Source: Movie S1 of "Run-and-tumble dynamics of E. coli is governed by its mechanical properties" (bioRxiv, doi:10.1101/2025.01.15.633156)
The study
The authors build a detailed computer model of an E. coli bacterium (cell body plus several helical flagella, coupled to fluid flow), examine how its physical characteristics affect swimming, and compare it with films of real bacteria.

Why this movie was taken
It is the experimental reference for the swimming behaviour being modelled. One live bacterium swims freely in dilute suspension in motility buffer. The strain is not named in the caption; the methods say AD62, which swims like wild type, was used for this type of observation. Green is GFP in the cell body; red is Alexa Fluor 647 dye on the flagella. The two channels are recorded simultaneously and superimposed (overlap looks yellow). Single panel, epifluorescence, 63x water objective. The microscope stage moves to keep the bacterium in view and in focus, so position in the frame is not true displacement. Camera rate is stated as 80 frames per second; the printed clock runs from 0.3 to 1.1 s over 65 frames. No scale bar is visible in the frames supplied.

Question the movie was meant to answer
How are the flagella arranged relative to the cell body over time, and how does this relate to the orientation of the bacterium?

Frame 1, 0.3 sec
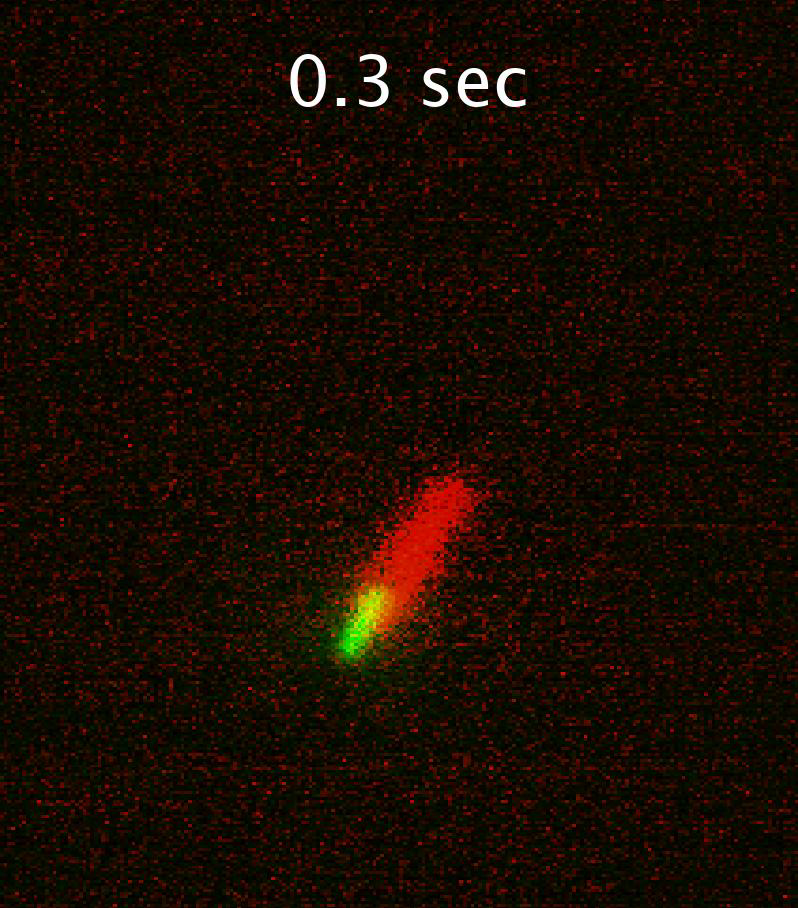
This is a single *E. coli* cell: a rod-shaped body filled with GFP, and several helical flagella whose filaments carry Alexa Fluor 647. Each filament is turned by a rotary motor in the cell envelope, powered by ions flowing inward, through a flexible hook. From other work, when the motors turn counterclockwise the filaments gather into a bundle that pushes the cell, while the body counter-rotates to balance the torque. Clockwise reversal of one or more motors can loosen the bundle and let the cell reorient. Because the motors are scattered over the body, the bundle need not lie on the body's axis, and an off-axis bundle can make the body wobble. The movie asks how this arrangement changes as the cell swims.

The cell now looks bundled, as in a run: the filaments form one compact tail, roughly twice the visible body length, extending from one pole, and no filament visibly splays away. Flagellar signal overlaps the body's tail-side half and runs along one flank, so the bundle lies nearly parallel to the body but offset to one side. Individual helices are unresolved, probably blurred by fast rotation during the exposure. The cell is probably swimming with its bare pole leading, though one frame cannot show direction.

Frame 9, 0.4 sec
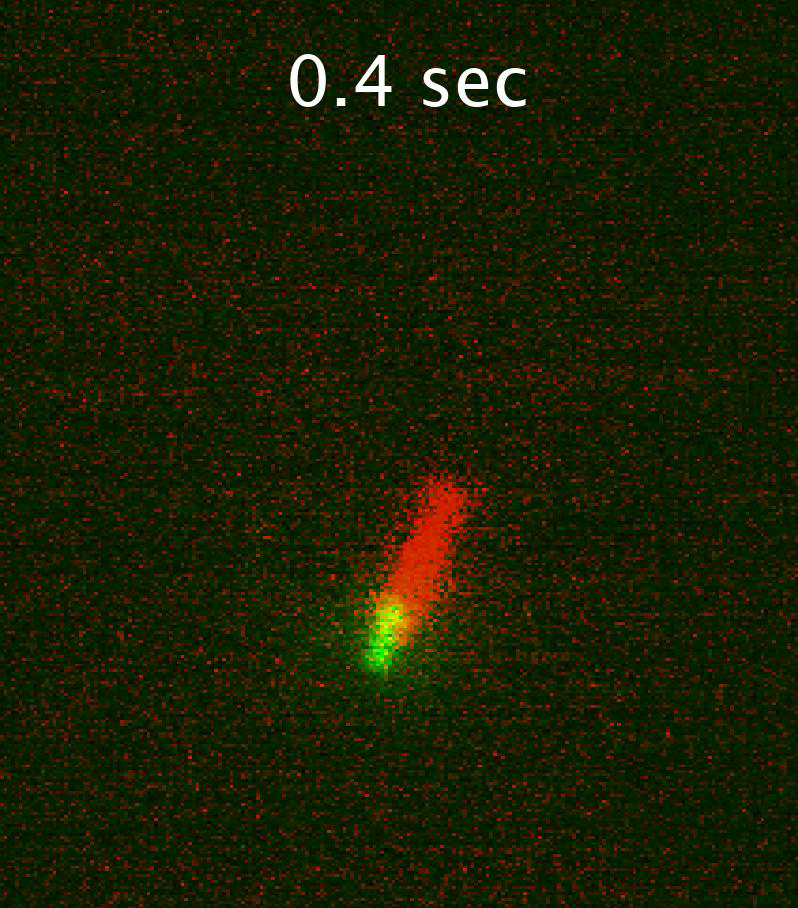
The cell is still running, and its body is wobbling around the bundle axis. Within a tenth of a second the leading pole swings out, back, and out again before returning past its starting angle, covering roughly 25–35° in the image. The flagellar bundle turns much less and stays compact, with no filament visibly leaving it, so these swings do not look like a tumble.

The flagellar signal also changes flanks as the body swings: the one-sided offset noted earlier was only one phase of this motion. That alternation fits a body that counter-rotates under the bundle's torque while tilted to the bundle, so its nose traces a cone, seen here as side-to-side swinging. The two outward swings are about 0.04 s apart, suggesting roughly 25 turns per second, plausible for *E. coli* body rotation but tentative from so few cycles. The bundle axis has also shifted slightly, either part of the wobble or a slow turn of the whole cell.

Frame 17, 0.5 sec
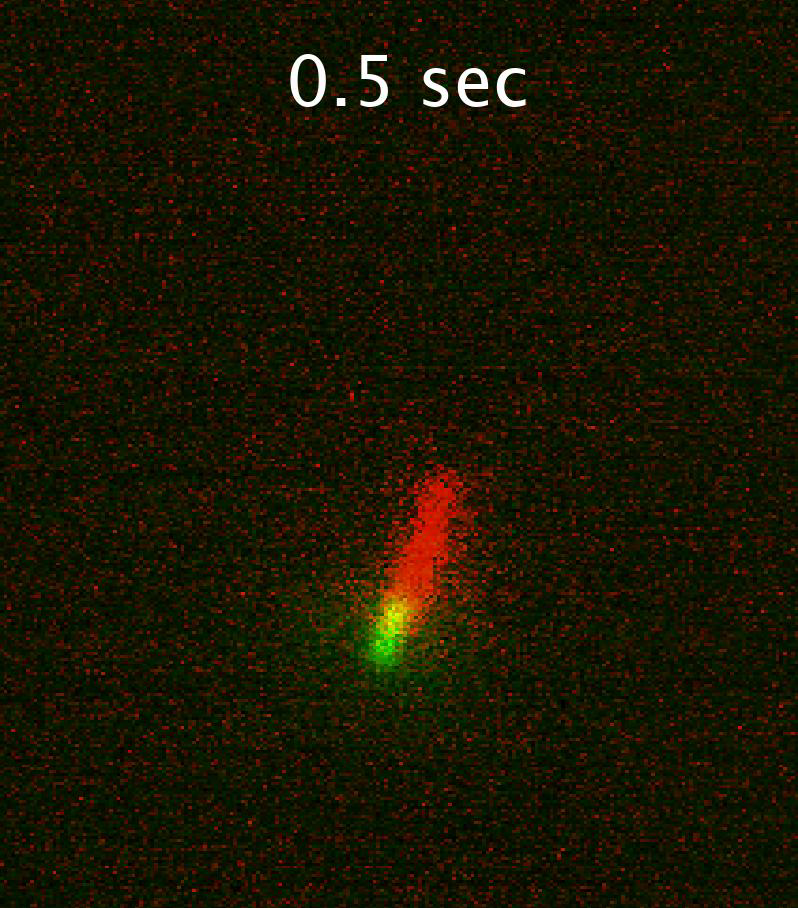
The cell keeps running, and its wobble recurs at an even spacing, as steady body rotation would produce, though so few swings cannot rule out irregular tilting. The body reaches its strongest tilt near 0.41, 0.45 and 0.49 s, returning closer to the bundle's direction or beyond it in between. The first and last swings cover roughly 20–25° in the image, but the middle one only about 5–15°. That spacing supports the earlier estimate, at about 25–30 turns per second. With only about three frames per turn, though, a faster rotation near 50–55 per second could look the same.

The flagellar signal again runs along opposite flanks of the body at opposite phases of the swing, while the bundle stays compact and turns only a few degrees. This suggests that the body is held at a tilt to the bundle and is carried round by the counter-torque, with flexible hooks probably allowing the bundle to keep its direction. No filament visibly leaves the bundle, so nothing suggests a motor reversal.

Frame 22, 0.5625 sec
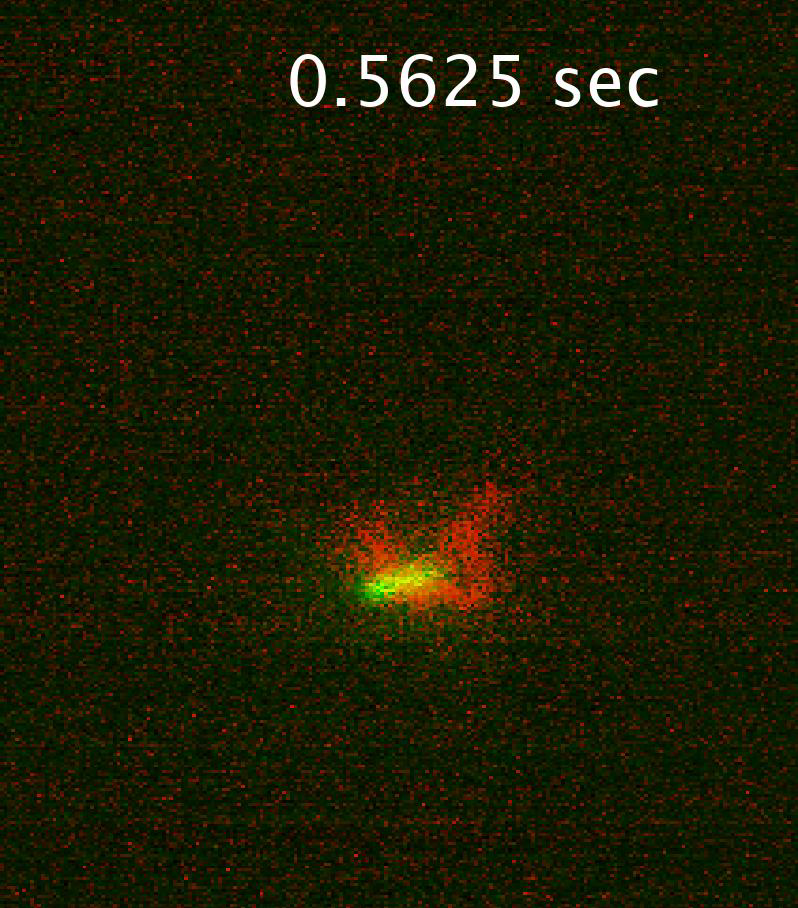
The cell leaves its run and appears to tumble: the bundle comes apart while the body swings across it. By 0.525 s the flagellar signal has broadened at its base and begun to separate along both sides of the body. It then spreads into a fan, and by 0.5625 s at least two groups rise from opposite halves of the body.

The body meanwhile turns the same way in every frame, by roughly 120–125° in the image, fastest between about 0.51 and 0.55 s, then slowing. Unlike the wobble, it does not swing back. The former tail-side pole apparently now points sideways, free of most filament signal, while filaments overlap the former leading half.

One or more motors probably switched to clockwise, so filaments now pull and twist against one another and torque the body. In optically trapped *E. coli*, several flagella often take part in one tumble (PMC3917375). Motor direction and filament shape are not resolved here, and whether loosening preceded turning is unclear at this frame rate. Tilt out of focus may dim the filaments but hardly explains the separate groups.

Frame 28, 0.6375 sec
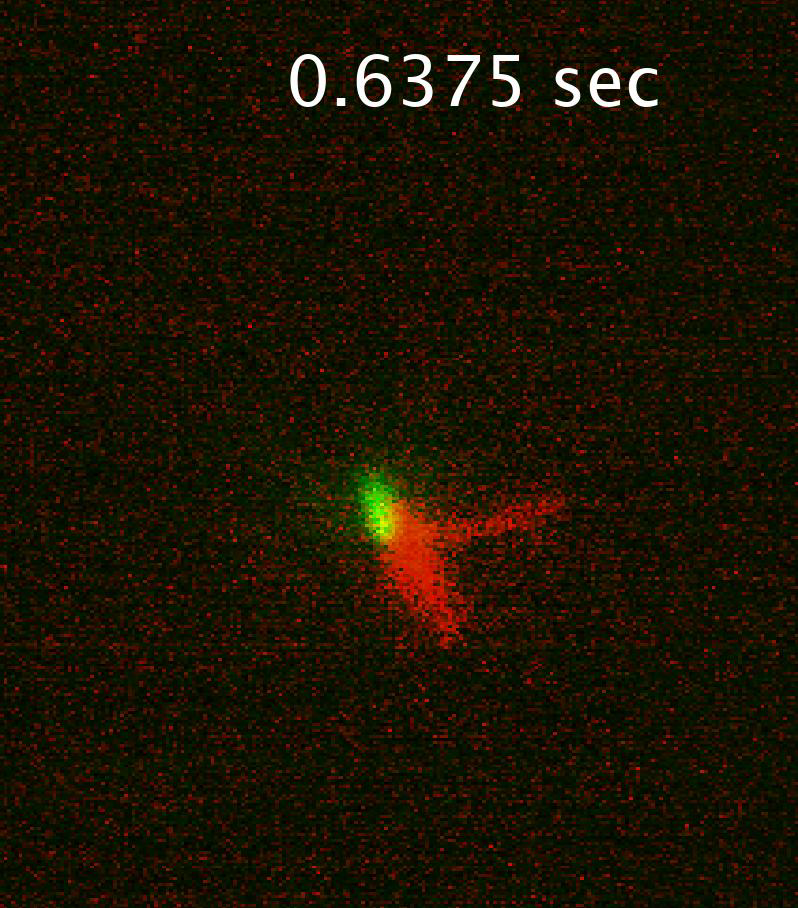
The cell passes through the widest spread of its tumble and begins to rebuild a bundle, reorienting as it does so. By 0.575 s the filaments form three separate arms, resolving the earlier fan. One arm, beside the former tail-side pole, then sweeps round with that pole, while another swings toward it from the opposite side. They converge after 0.6125 s and by 0.6375 s form a broad, dense tail. The third arm stays out as a thin strand, perhaps a single filament.

The body turns roughly 85–90° in the image, slowly at first and fastest as the arms merge, until it lies within about 20° of the new tail. If the poles were followed correctly, the same pole is again tail-side.

Probably most motors now turn counterclockwise, and flow between the filaments plus body counter-rotation draw them together. The outlying filament may still be turning clockwise, or may simply not have been drawn in yet; its rotation is unresolved.

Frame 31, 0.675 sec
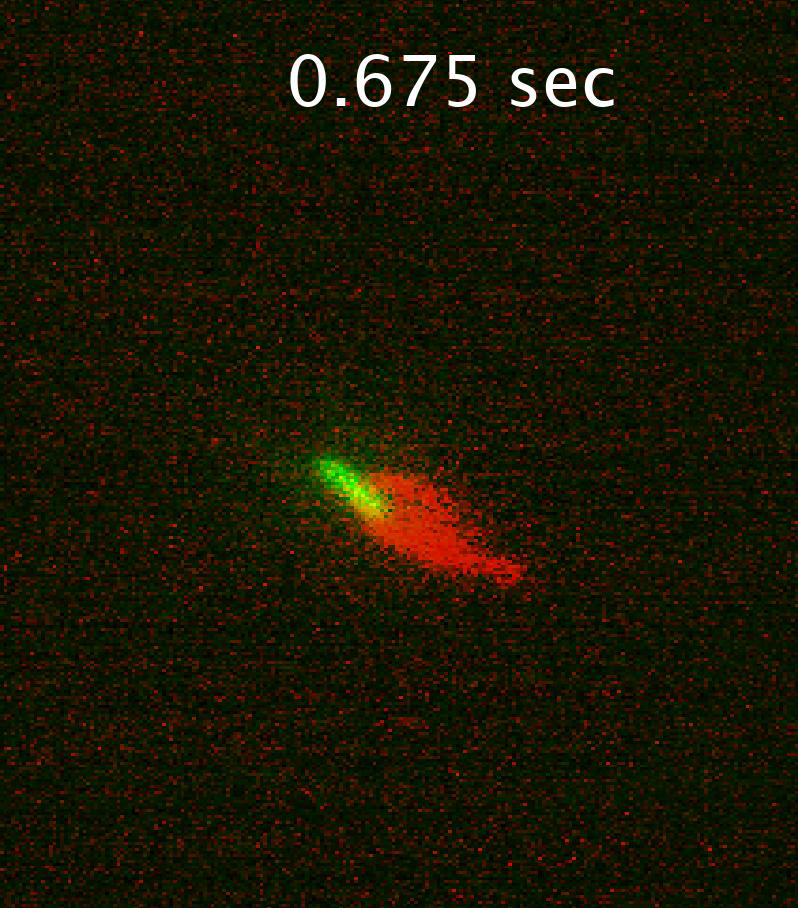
The cell gathers its filaments into one tail, closing the tumble's visible spread for the moment. The outlying strand lies down onto the main tail: the point where they part moves away from the body until, by 0.675 s, no separate arm remains, only a tapered tail with a slender tip. Joining from base to tip fits filaments being wrapped together by their own rotation and the body's counter-rotation, with flow between them helping. The strand's filament is therefore probably turning counterclockwise now, though whether its motor had just switched back or it simply joined late cannot be told.

Strand and tail swing toward each other, each by roughly 20–30°. The strand may be pulling the tail toward it, but the body turns about 40° the same way as the tail, almost all before 0.6625 s, so the tail could equally be carried round by the body. The body ends nearly aligned with the tail, as expected if joined filaments push along a shared axis.

The bundle is still broad near the body and bulges along one flank, so it probably has yet to tighten fully. The body also looks longer than before, perhaps because it is levelling into the focal plane.

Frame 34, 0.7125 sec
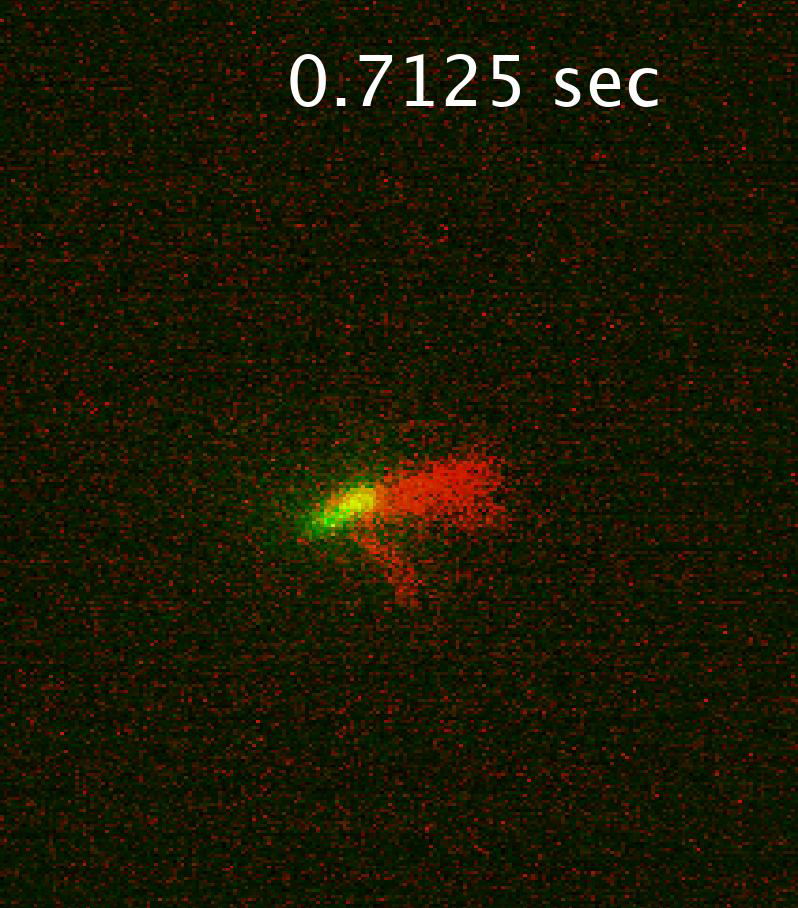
The cell loses the tail it had just gathered and keeps tumbling. The filaments loosen first: by 0.6875 s the tail has broadened while the body has turned only about 10°. By 0.7 s they fan out along the body's flank, and by 0.7125 s they form a main tail and a thin strand from near mid-body, about 60° apart.

The body turns roughly 110° in the image, about 50° in each of the last two frames, far beyond the earlier wobble. The main tail turns only about 50°. The body keeps most of its visible length throughout, so the turn lies largely in the focal plane. If it took the shorter path between frames, it has swapped ends: the former leading pole now lies beside the main tail.

Probably one or more motors switched to clockwise, or never left it, pulling the half-formed bundle apart and torquing the body. The strand may be such a filament; its shorter length could reflect a changed helical form or tilt out of focus.

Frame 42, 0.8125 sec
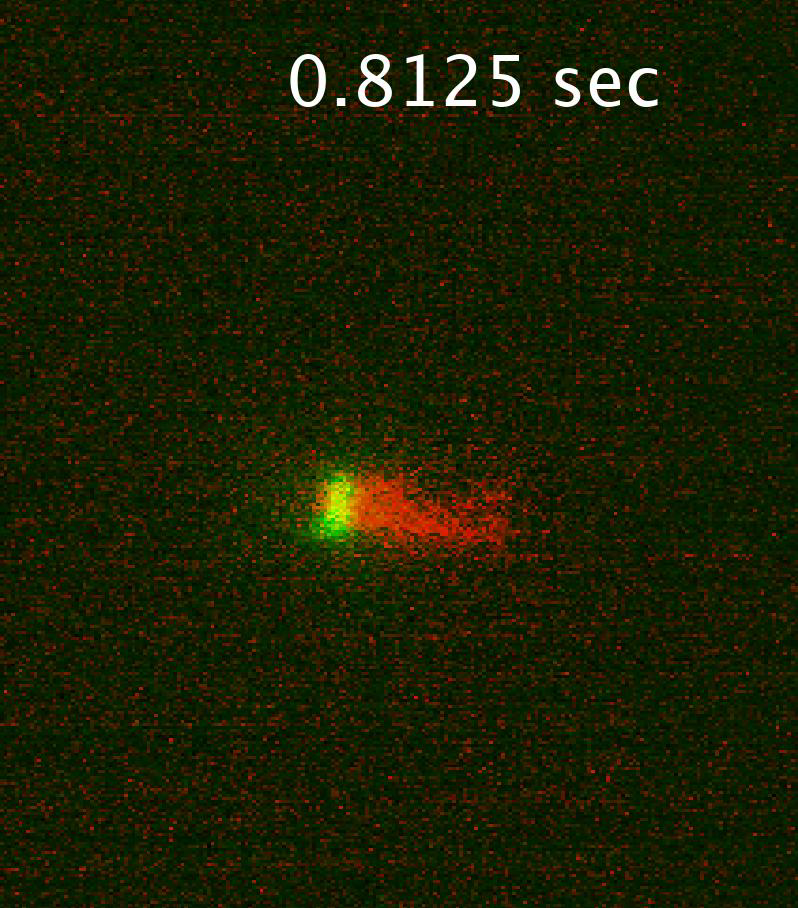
The cell tries again to gather its filaments, but the bundle stays loose while the body tips out of the image plane and then swings across it. The strand folds toward the main tail, slowly until 0.725 s and then quickly, leaving only a bulge at the tail's base by 0.7625 s and one broad-based tail by 0.775 s. As before, its filament was probably drawn in by rotation and flow.

From 0.7375 s the body shortens, reaching a round spot at 0.7625 s, less than half its earlier length, and it recovers by 0.7875 s while the tail keeps its length. It was therefore probably tipping toward the line of sight, steeply angled to its filaments. If it carried on through, it swapped ends; if it tipped back, it did not, and the image cannot say which. By 0.8 s the tail forks into two prongs, and at 0.8125 s the body lies almost crosswise to it, having turned about 60° in the image in one frame. The tail turns only about 20–30° over the whole interval.

Probably two filament groups are pulling from separate sites, after another reversal or because bundling was incomplete. A wide body wobble under a loose bundle could also explain the swing, and the prongs might instead be the edges of one spinning, wide bundle.

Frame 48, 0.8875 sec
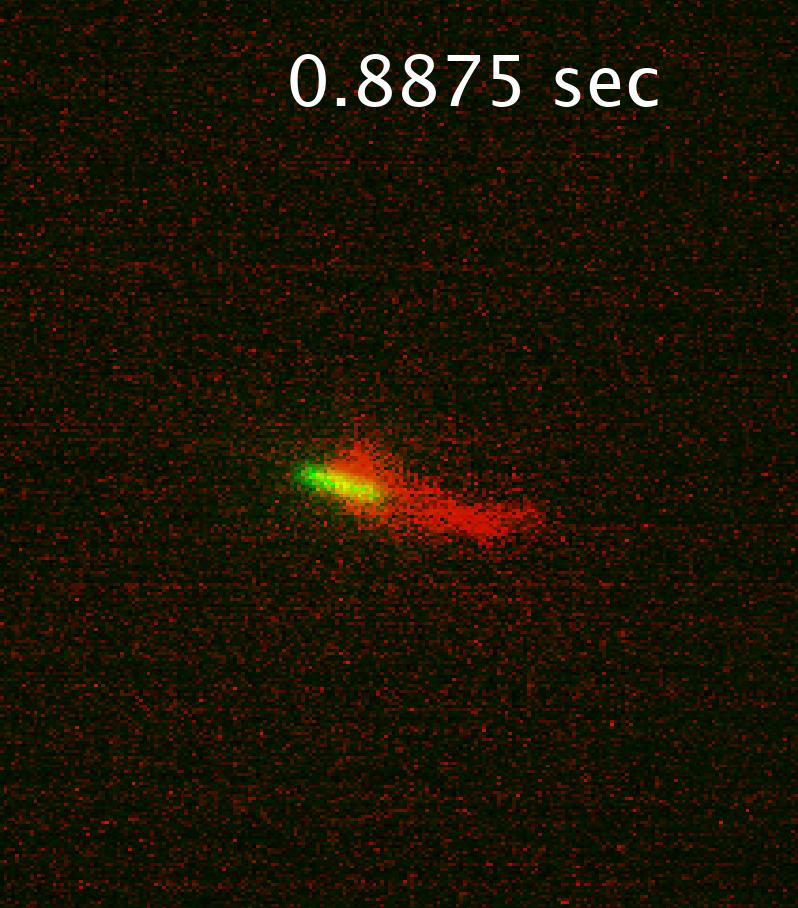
The cell turns its body right past the crosswise position and into line with its filaments, seeming to settle into a run in a new direction although the bundle remains loose. Rather than swinging back, the body keeps turning the way it was going: about 65° by 0.825 s and 25–30° more by 0.8375 s, assuming the shorter path. Counting the preceding step, it has turned about 150° in three frames, so the pole that was bare at 0.8 s is now beside the tail and the opposite pole is bare. The body has thus probably swapped ends relative to its filaments, which fits a back-and-forth wobble less well. Two such large steps between frames leave room for another path, however.

The body then stays within about 10° of one heading, nearly parallel to the tail. Probably most filaments now push together along one axis, so their torques no longer swing the body widely.

A short side strand folds into the tail by 0.85 s, but filament signal then bulges along one flank at 0.8625 s and the opposite flank at 0.8875 s. A loose filament base carried round by the counter-rotating body would do this, at perhaps 20 turns per second, though this is barely one cycle. The tail also widens, forks at 0.875 s and ends bent, which could mean unjoined tips or the outline of a helical bundle.

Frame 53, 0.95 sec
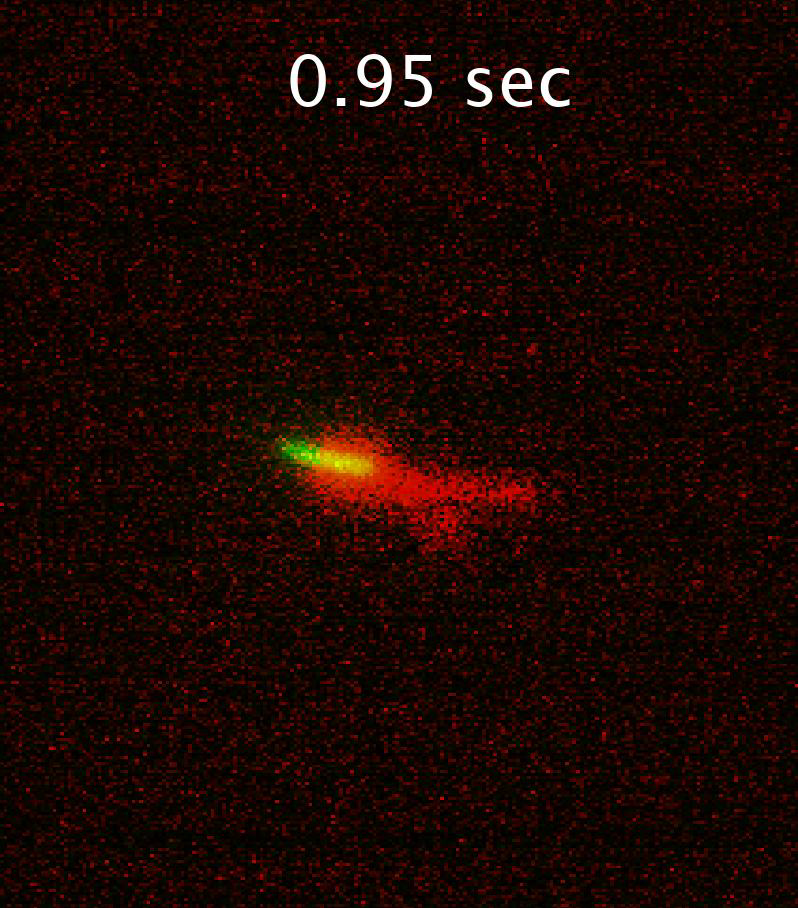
The cell keeps its new heading, but its filaments still work as at least two loosely joined groups. The tail narrows by 0.9125 s, then opens into two strands that meet near the tip at 0.925 s. By 0.9375 s they are separate almost to the body, lying along opposite sides and ending at different lengths. This favours distinct filament groups over the outline of one wide helix, though that remains possible for the looped shape at 0.925 s. By 0.95 s their bases have merged, leaving a short side prong midway along the tail. This resembles the earlier base-to-tip joining and fits mostly counterclockwise rotation, though motor direction is unresolved.

The body swings about 20–25° away from its heading by 0.9125 s, then returns while the tail turns much less: a wobble rather than a renewed tumble. The filament bulge changes flanks again and reaches further forward: at 0.925 and 0.9375 s it lies beside the body's leading half, close to the leading pole, so some filament is being carried alongside the body instead of trailing. This supports body counter-rotation at perhaps 15–20 turns per second, slower than the run estimate but covering too few cycles to compare firmly.

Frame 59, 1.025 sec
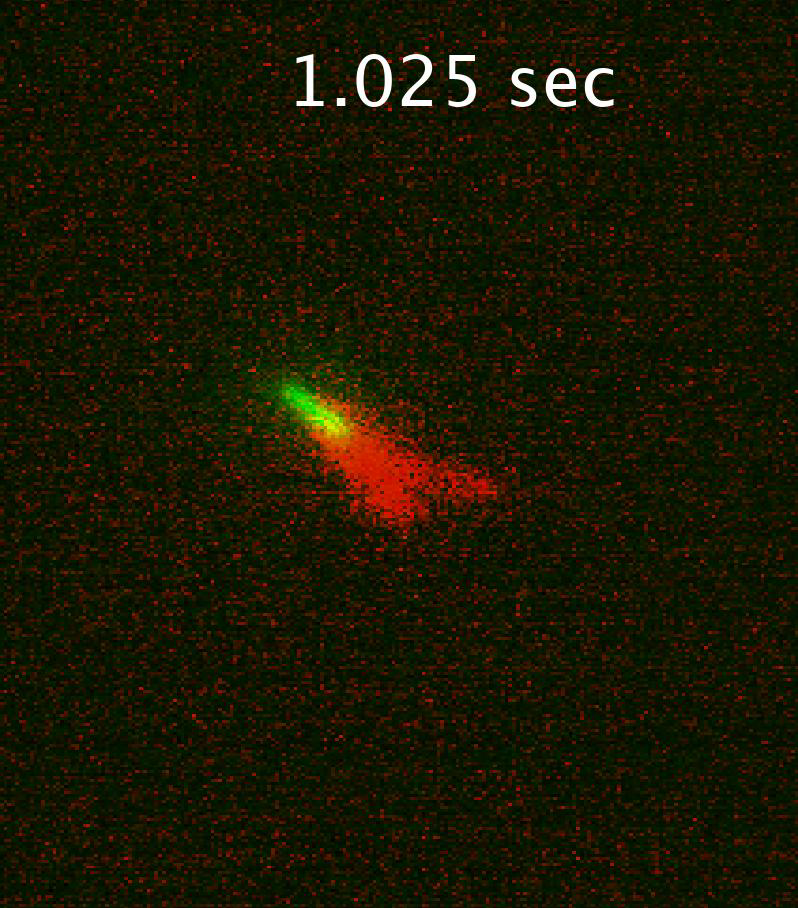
The cell draws most of its filaments into one tail, but the base stays loose and a group swings out beside the body, so a steady run has not yet been reached. The side prong is gone by 0.9625 s, but at 0.975 s filament signal lies beside the body's leading half, on the same flank as at 0.925 s. By 0.9875 s it forms a short arm pointing partly toward the leading pole. The arm then sweeps back, by roughly 120° in the image by 1.025 s, and merges into a broad group nearly in line with the body. The rest of the tail opens into strands, leaving a thinner one at an angle.

The signal's return to that flank after about 0.05 s matches the recent wobble, so the arm is probably the same loose group, carried round by the body's rotation and swung outward, rather than a new escape. A brief clockwise reversal could also have pushed it out; motor direction and helical form remain unresolved.

The body turns about 25° by 0.975 s, before the arm is widest, and does not swing back as in the earlier wobble. Uneven pull from the separated groups probably holds it there. Counterclockwise rotation and flow could then have drawn the arm back.

